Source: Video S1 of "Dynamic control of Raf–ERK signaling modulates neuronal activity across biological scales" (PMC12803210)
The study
The authors build opto-miniRaf, a two-part, AAV-delivered tool (CRY2-Raf1 fragment plus membrane-bound CIBN-EGFP) meant to switch on ERK signaling with blue light. They test it in cultured rat neurons, mouse brain slices and live mice, and ask whether ERK affects neuronal activity.

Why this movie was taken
It is a control recording, with no drug and no blue-light stimulation, probably before dark incubation. Primary rat cortical neurons carry opto-miniRaf and the calcium sensor jRCaMP1a (red, brighter when calcium rises); the EGFP part is not shown. Single panel, widefield epifluorescence, 10× objective, day 13 in culture, recorded at 4 frames per second. The printed clock runs from 00:00 to 12:27, apparently min:s; the movie file may not keep every recorded frame. Scale bar 100 µm.

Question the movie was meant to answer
What calcium activity, if any, do these neurons show without treatment, and how is it distributed across cells and over time?

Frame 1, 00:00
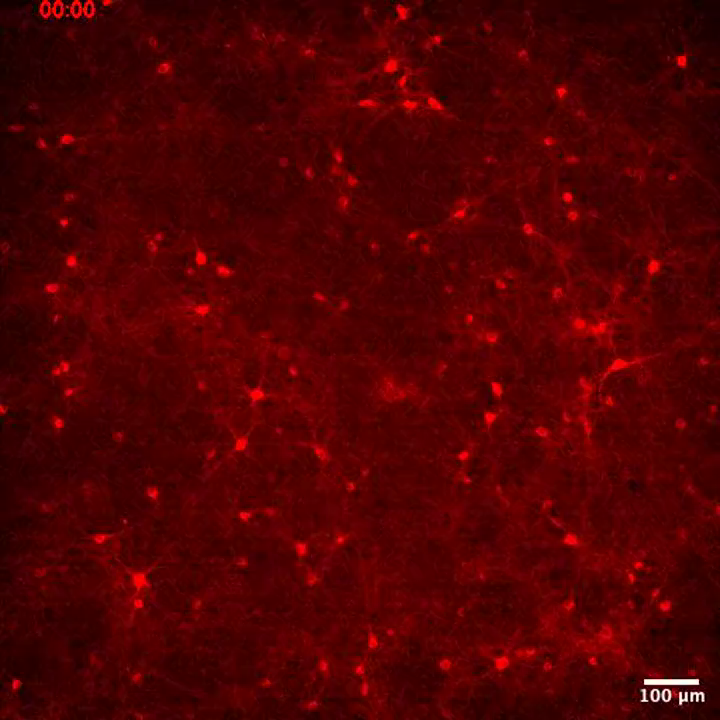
This is a network of rat cortical neurons at day 13 in culture, an age when such cultures have usually wired themselves with excitatory and inhibitory synapses and often fire spontaneously in bursts. When a neuron spikes, voltage-gated channels, along with NMDA receptors at active synapses, let calcium in. jRCaMP1a brightens as it binds that calcium, and its signal outlasts the spikes, so it reports firing in slowed form. The neurons also carry opto-miniRaf: blue light should make CRY2 bind membrane-anchored CIBN, bringing the Raf1 fragment to the membrane to drive MEK and then ERK. Without blue light that switch should stay largely off, and the longer wavelengths that excite jRCaMP1a should barely engage CRY2. The recording therefore asks what the network does on its own, the baseline for judging any ERK effect.

Now, many scattered cell bodies stand out, a few with tapering dendrites, over a dim, hazy mesh that is probably neurites plus out-of-focus fluorescence. The cells differ widely in brightness, but one frame cannot separate high calcium from high sensor expression or cell thickness. The network may be between bursts; only changes within the same cells over time can show whether it is firing.

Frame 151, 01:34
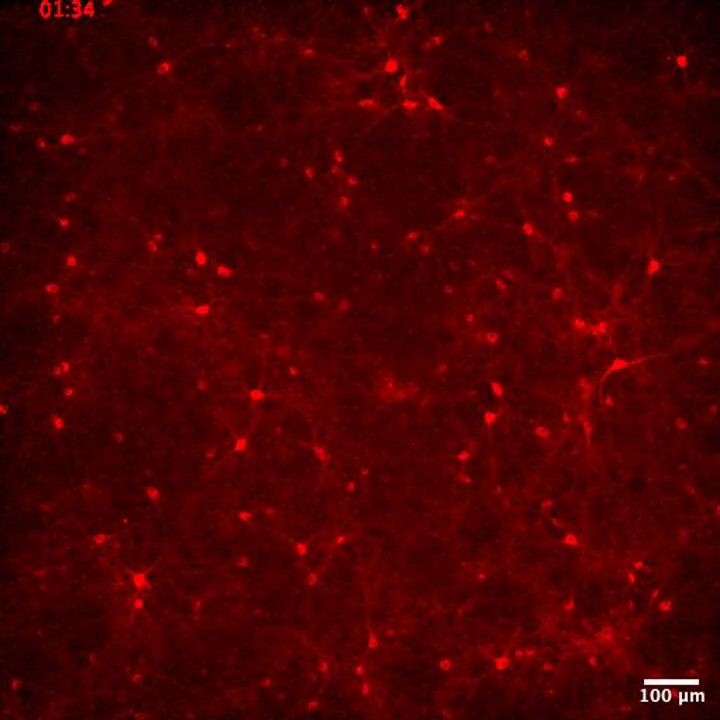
The network probably fires only weakly over these 94 seconds, with one small shared lift near 00:52. Most cells change by no more than a few percent, but at 00:52 they brighten by about 7% on average, the low-lying neuron with the long, straight dendrite and the crowded neurons at lower right by 10–12%, while the haze between them gains only 1–2%. A rise carried by particular cells rather than by the whole field fits a brief bout of spiking, with calcium entering through voltage-gated channels and NMDA receptors. It is largely gone in the next second, and smaller lifts follow up to about 01:02.

The same somata otherwise stay bright and the same ones stay faint, so much of the difference between neurons is probably standing variation in jRCaMP1a expression, cell thickness or resting calcium. Single spikes may be too weak to see.

The whole field loses about 6% of its signal in the first half minute, flickering as it does so, then declines more slowly. Sensor bleaching probably explains most of this, though calcium settling from an earlier, more active state would look similar.

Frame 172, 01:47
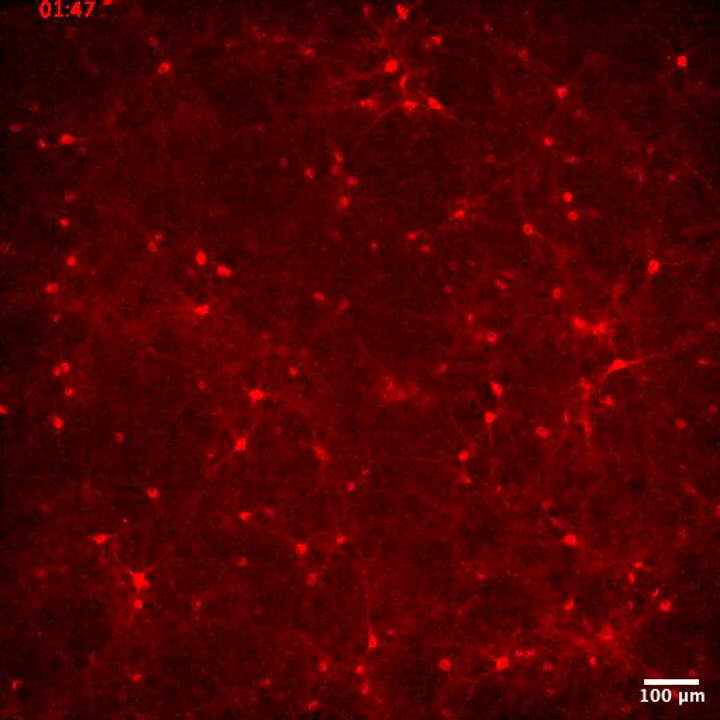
The network stays quiet for nearly all of these 13 seconds. The average neuron holds within about 2% of its resting signal, and neither the clustered neurons nor the neurite mesh rises and decays together, so calcium entry and clearance are probably in balance in most cells. In the mouse visual cortex jRCaMP1a halves its signal in about 0.6 s once spiking stops (PMC4846379), so a short burst leaves little trace after a second or two; the quiet is supported here because the signal stays flat second by second, not only at spaced moments.

Only at the very end, as the clock reaches 01:47, do the low-lying neuron, its long dendrite and the haze begin to lift, which may be the start of firing. Isolated spikes in single cells remain possible below detection, and whether the pause separates bursts or belongs to a culture that rarely fires cannot yet be told.

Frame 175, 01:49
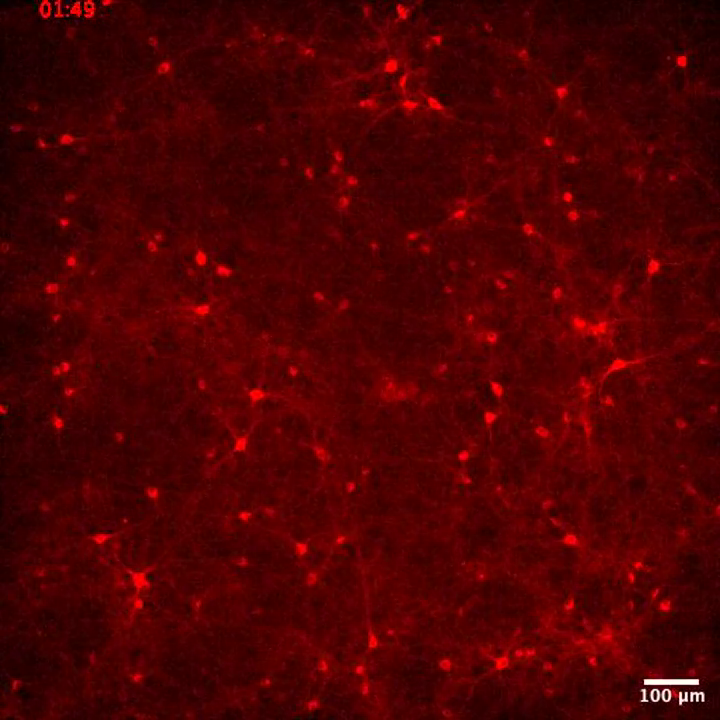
The network begins a shared bout of firing. By 01:49 about half of the neurons have brightened, with an average rise near 8%. The low-lying neuron gains about 11% in its soma and 7% along its long, straight dendrite, the crowded neurons at lower right gain about 14%, and the haze of neurites lifts by 5%. Soma and dendrite rising together fit spikes travelling back from the cell body and opening voltage-gated calcium channels, with NMDA-receptor entry at active synapses probably adding to it.

The cells are scattered across the culture, so recurrent excitatory synapses are the likely route of recruitment. The rise builds over about two seconds rather than appearing at once, which suggests that firing is still spreading or that calcium is summing over repeated spikes.

The brightest neurons, such as the curved one on the right, barely change, perhaps because they are near the top of the display range. Brighter illumination could lift the haze too, so the bout needs its decay to be secure.

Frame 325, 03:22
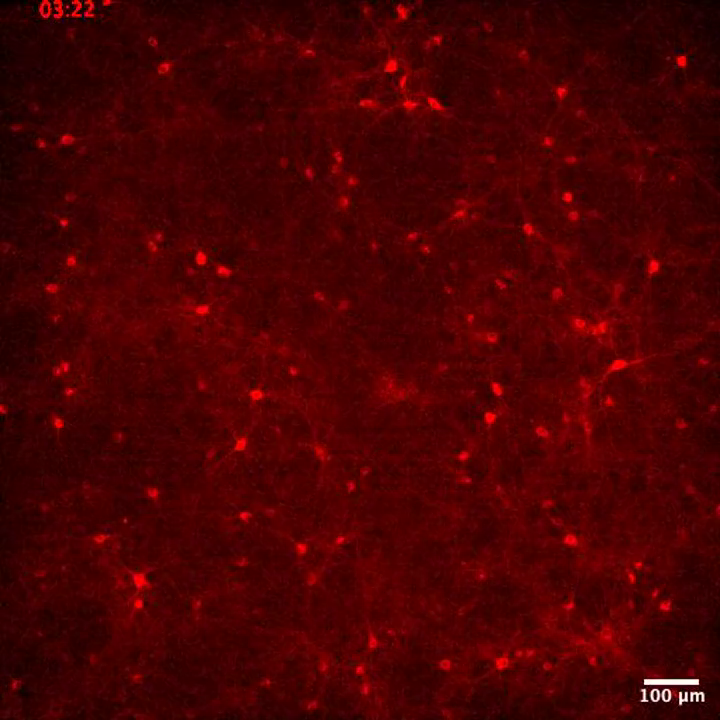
The network brings its bout to a peak at 01:50 and then returns to rest. The average neuron is about 11% above baseline at 01:50, the low-lying neuron 17% in its soma and 14% in its long dendrite, and three quarters of the cells take part. By 01:51 most of the rise is gone and by 01:52 the signal is at baseline, so the bout lasted about four seconds as the sensor reports it. Firing has probably been stopped by synaptic depression and calcium-activated potassium currents, helped by inhibition, and pumps and exchangers then clear the calcium.

Neurons of equal brightness respond very unequally, which a change in illumination or overall focus would not produce. The crisper dendrites near 01:49 were therefore probably real calcium signals.

Two smaller lifts follow near 02:37 and 02:47, with cells up by 5–7% and the haze by about 4%. They match the cells of the first bout only loosely, so part of them may be flicker. Otherwise the culture is quiet to 03:22, and the haze drifts slightly lower, probably by bleaching.

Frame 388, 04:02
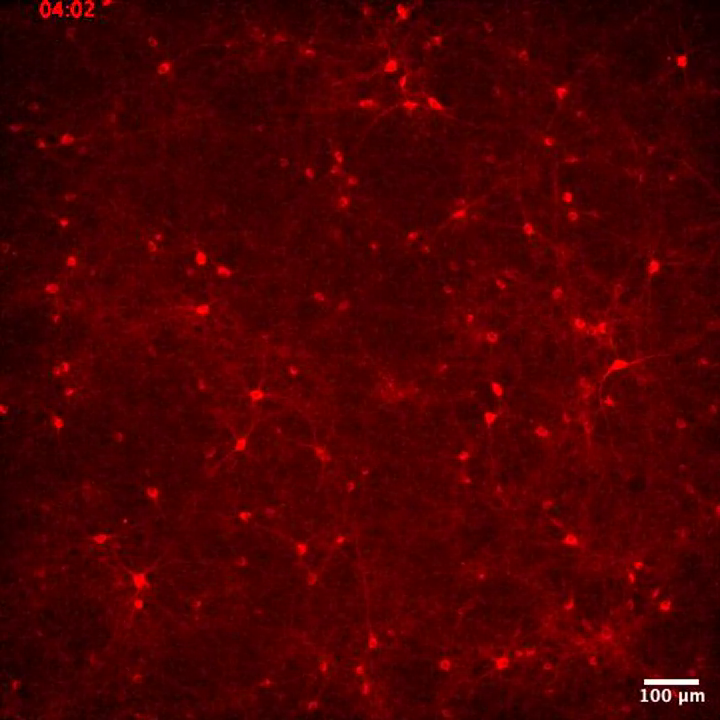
The network is quiet through these 40 seconds. The average neuron stays within about 2.5% of its resting signal from 03:22 to 04:02, and no set of cells rises and falls together as they did at 01:47–01:51. One small lift, near 03:56, raises the low-lying neuron's soma by about 10% while most other cells move by 2% or less; it may be a few spikes in that cell and some partners.

Thin dendrites of the branched pair left of centre, and of the cluster near the top, look sharper and fainter from moment to moment without their cell bodies or the haze following. That is more likely compression or slight focus change than calcium entering dendrites.

Most neurons therefore probably sit near resting calcium, with pumps and exchangers balancing leak and any scattered spikes. Inhibition or too little spontaneous drive could keep such spikes from recruiting the culture, but this signal cannot say which.

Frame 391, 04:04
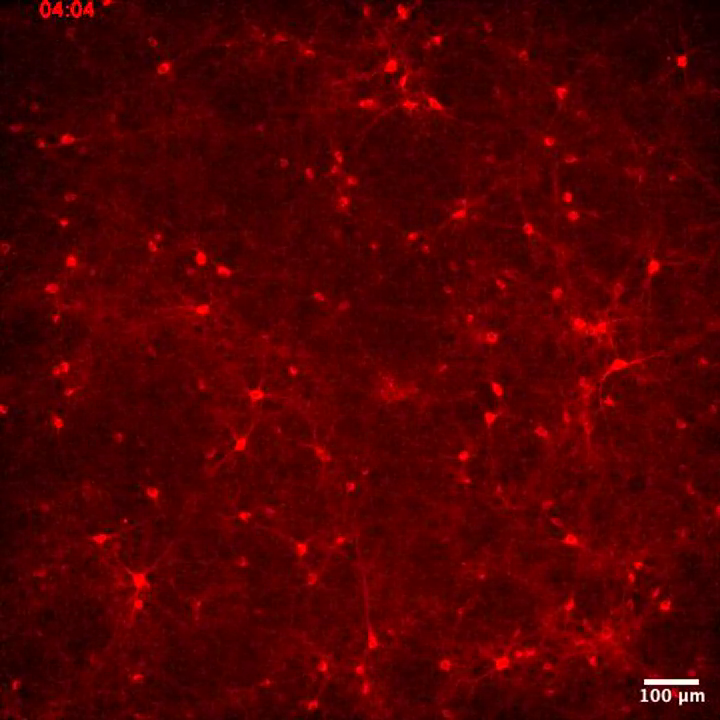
The network probably enters a strong shared bout of firing here, with calcium rising in many neurons within two seconds. The average cell gains about 14%, nearly nine in ten take part, and the low-lying neuron gains about 20% in its soma and 17% along its long, straight dendrite, which thickens where it meets the cell body. The crowded neurons at lower right rise by about a quarter. Signal continuous from soma into dendrite suggests spikes travelling back from the cell body and opening voltage-gated channels, alongside synaptic NMDA-receptor entry. Near-simultaneous change in distant cells fits recruitment through recurrent excitatory synapses, the same neurons leading as at 01:50.

The brightest compact somata barely change, probably because they are close to display saturation; dimmer cell bodies clearly rise. The haze between neurites also brightens, by about 9%, but less than the cells, and overall signal increases, which refocusing alone would not do. A momentary rise in illumination could add to it. Whether this is a true burst depends on a decay over the next seconds.

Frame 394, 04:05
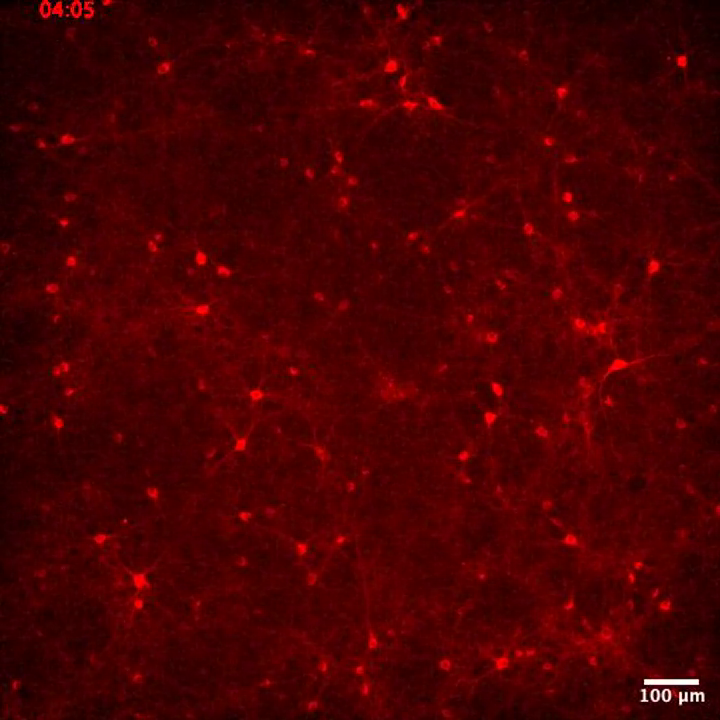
The network comes out of the shared bout, with calcium signal back near rest in most neurons about a second after it rose. The average cell has fallen from 14% above baseline to about 1%. The long, straight dendrite low in the culture has faded along its length, its soma is within about 4% of rest, and the processes and haze around the crowded neurons at lower right have weakened together.

Underneath, spiking has probably stopped as synaptic depression, inhibition and calcium-activated potassium currents end the recurrent excitation. Pumps, exchangers and buffers then lower free calcium, and jRCaMP1a dims as it releases its own. This is fast but possible for the sensor: its signal halves in about 0.6 s after activity stops in the mouse visual cortex (PMC4846379), so the calcium load was probably brief and modest.

The brightest neurons, such as the curved one on the right, barely changed in either direction, probably because of display saturation. Dimmer somata of matched brightness rose and fell by different amounts, which argues against a flicker of the lamp as the whole cause.

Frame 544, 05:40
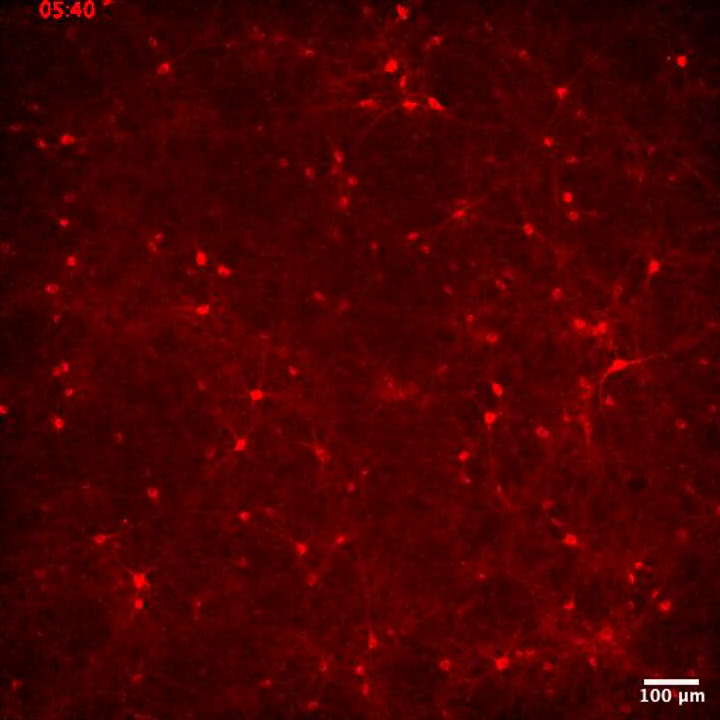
The network fires several more bouts in these 95 seconds, all weaker than the one at 04:04. Cells rise by 6–7% near 04:24 and 04:41, and by about 9% near 05:16, when the low-lying neuron gains 20% in its soma and 11% in its long dendrite and about six in ten neurons join. Another rise of about 7% follows near 05:20. Each is largely gone within one to three seconds, as expected when a short run of spikes lets calcium in and extrusion clears it. The rises at 04:24, 04:41 and 05:20 are more uniform across the field, so illumination flicker may contribute to them.

One neuron also acts on its own. The small soma at the lower left edge of the culture brightens by about two thirds near 05:04 while other cells change by about 3%, fades over a few seconds, and brightens again with the bout at 05:16. This is probably a private burst of spikes, so activity here includes single cells as well as shared bouts.

Between events the neurons sit near rest, and the field keeps dimming slowly, probably by bleaching.

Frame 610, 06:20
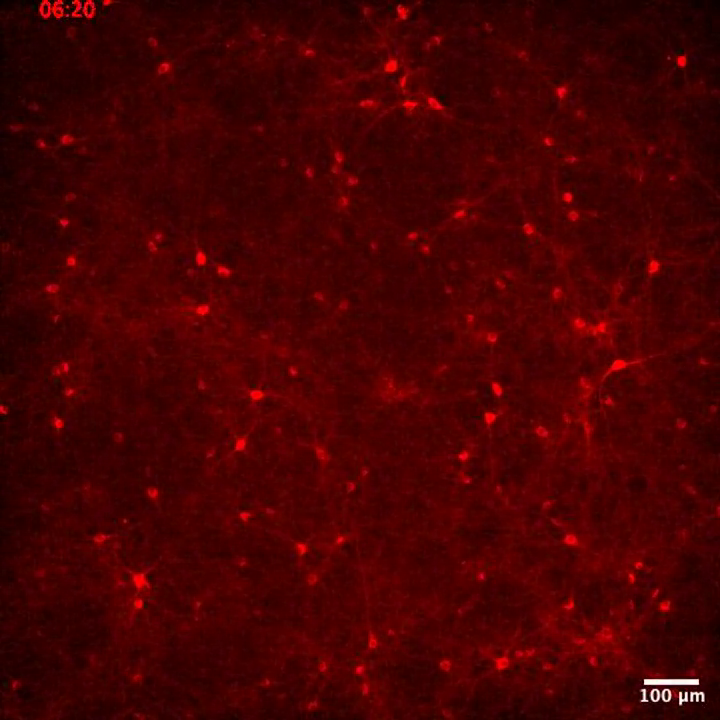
The network produces one restricted bout near the start of this interval and is then quiet. At 05:42 the low-lying neuron gains about 19% in its soma and 7% along its long, straight dendrite, and about a third of the neurons brighten with it, while the haze gains only 1–2%. One second later the low-lying neuron is still raised by about 12%, and within three seconds it is back to rest. A rise in a subset of cells without the surrounding haze is hard to explain by brighter light, and the cells involved are those that also lead the larger bouts, so a recurrently connected subset probably fired without carrying most of the culture with it.

From about 05:45 to 06:20 no group of somata rises and decays together. Most neurons then probably sit near resting calcium, with extrusion balancing leak and any sparse spiking. Inhibition or weak recurrent excitation could keep scattered spikes from recruiting the culture, but this signal cannot say which.

Fine dendrites sharpen and blur without their somata following, which is probably compression or small focus shifts.

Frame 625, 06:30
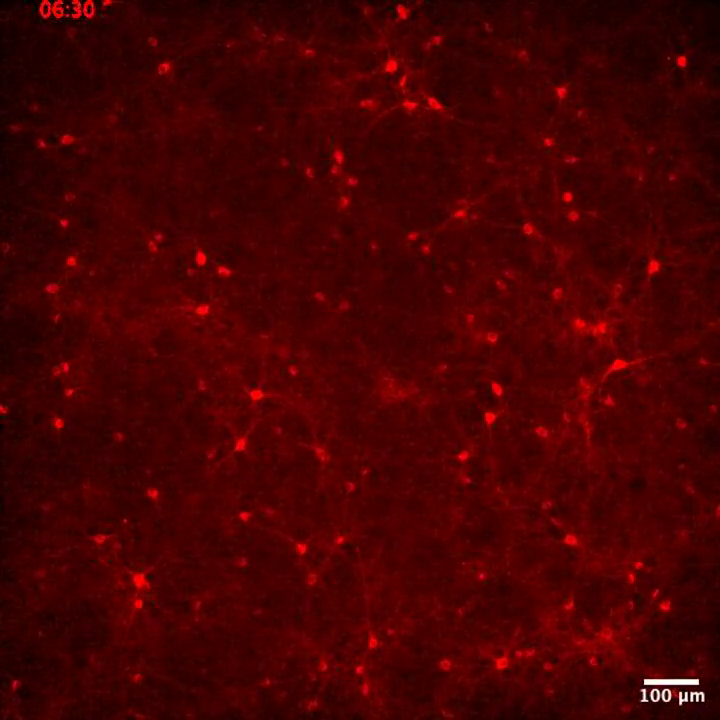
The network fires a brief shared bout at 06:22 and a smaller one near 06:29. At 06:22 the average neuron gains about 10%, nearly eight in ten cells take part, and the low-lying neuron gains 19% in its soma and 10% in its long dendrite, with the crowded cells at lower right up by about 16%. By 06:24 most of this is gone. A rise within about a second and a fall within one to two seconds fit recurrent excitation recruiting many neurons at once, with calcium entering through voltage-gated channels and NMDA receptors. Inhibition and synaptic depression could then end the firing while pumps and exchangers clear the calcium.

The rise is uneven: neurites gain more than the dim areas between them, and cells of equal brightness gain different amounts. The cells that gain most are those that led at 01:50 and 04:04, so a pure flicker of the light is unlikely.

Near 06:29 the low-lying neuron rises again by about 17% and is still 9% up at 06:30, while fewer cells join and the haze hardly moves. Firing at that moment is probably confined to a subset.

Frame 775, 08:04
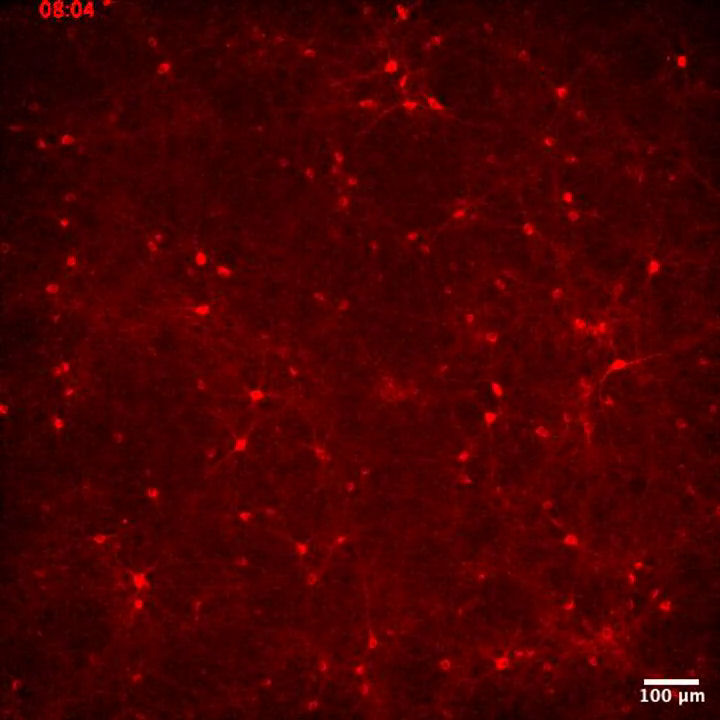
The network fires one of its strongest shared bouts at 07:32. The average neuron gains about 16% within a second, nine in ten cells take part, and the haze gains 10%. The low-lying neuron rises by 22% in its soma and 17% along its long, straight dendrite, and the crowded cells at lower right by a quarter. At 07:34 the average has fallen to 3%, though the low-lying neuron is still 12% up, and by 07:35 nearly all cells are at rest. A cell that stays raised longer than its neighbours probably fired more spikes or clears calcium more slowly.

The same cells lead as at 04:04 and 06:22, and the brightest compact somata, such as the pair right of centre, again hardly change, probably because of display saturation. This repeatable pattern fits recurrent synapses recruiting the same neurons, with spikes spreading back into dendrites and NMDA-receptor input supplying calcium that extrusion then clears.

Most cells are slightly raised in the seconds before, from about 07:17, which may be low-level firing building toward the bout. Small lifts in the low-lying neuron follow for about ten seconds. By 08:04 the culture is near rest and slightly dimmer than at 06:30, consistent with slow bleaching.

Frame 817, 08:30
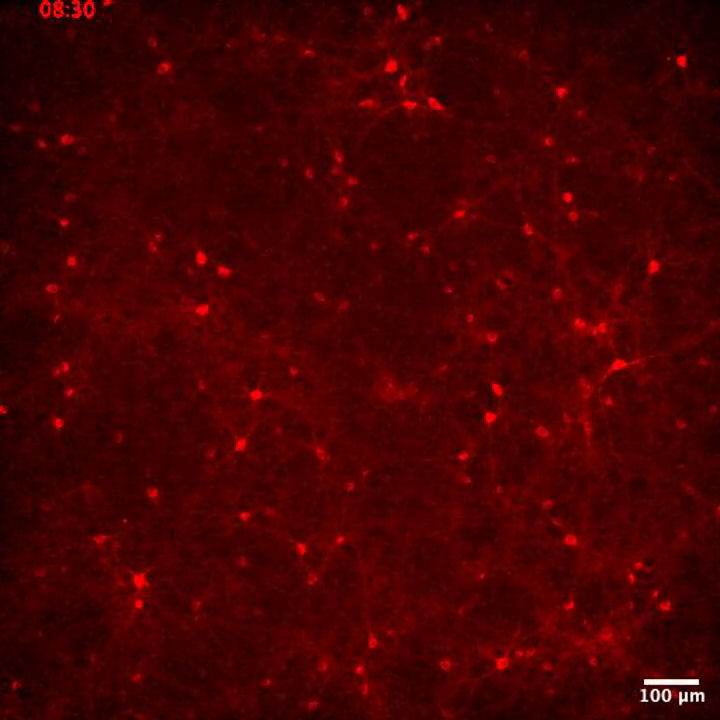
The network shows no clear calcium event over these 26 seconds. The average neuron stays within about 3% of its resting signal second by second, and the large branched neuron at lower left, the crowded neurons at lower right and the low-lying one with the long, straight dendrite stay nearly level. Shared bouts in this culture have risen and fallen within a few seconds, so this is a genuine pause in them rather than a gap between views. Weak or sparse spiking could still be missed.

Thin dendrites around the branched pair left of centre vary slightly in clarity while their somata hold steady, which is no more than flicker.

Most neurons therefore probably sit near resting calcium. In cortical cultures without inhibition, modelling places recovery from synaptic depression near one second and cellular adaptation at 2–8 s (PMC3795681), so fatigue left from the 07:32 bout is unlikely to explain this quiet on its own. Too little spontaneous drive, or inhibition holding scattered spikes in check, is more likely, but the sensor cannot distinguish them.

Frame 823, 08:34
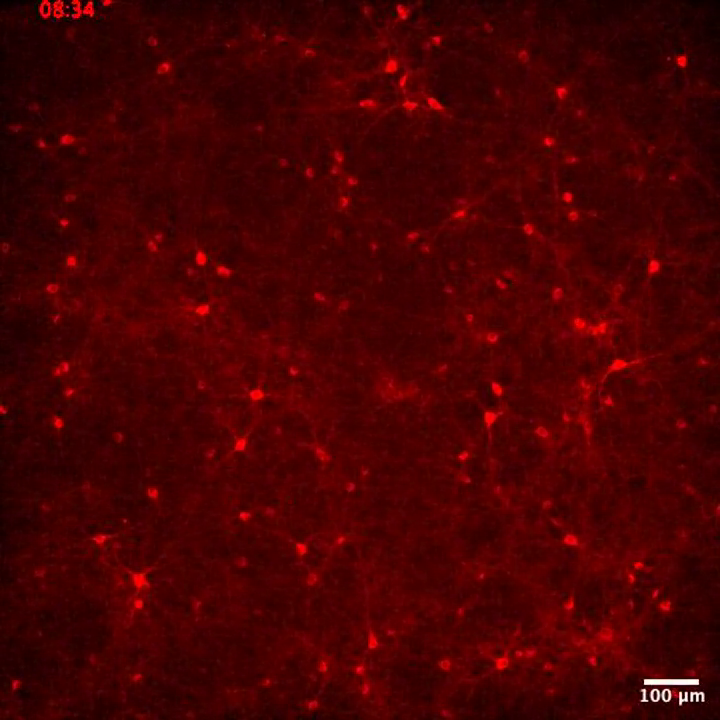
The network starts a restricted bout, ending the quiet stretch. By 08:32 the low-lying neuron gains about 15% in its soma, the lower of the bright pair right of centre shows its descending dendrite about 7% brighter, and the small soma at the lower left edge rises by about a third. All three remain raised at 08:34. About a quarter of the neurons brighten clearly, many compact somata barely change, and the average rise is only 5%.

A rise held for about two seconds in these cells suggests that they keep spiking, rather than firing once and letting jRCaMP1a fade. The return of the same leading neurons points to a recurrently connected subset, recruited by synaptic excitation, with back-propagating spikes and NMDA receptors probably loading their dendrites with calcium.

The haze rises by no more than 2%, far less than in the culture-wide bouts, which argues against brighter illumination and suggests that most of the network did not join. Sharper focus or compression could still exaggerate the fine dendrites. No decay is seen yet, so the bout's duration remains open.

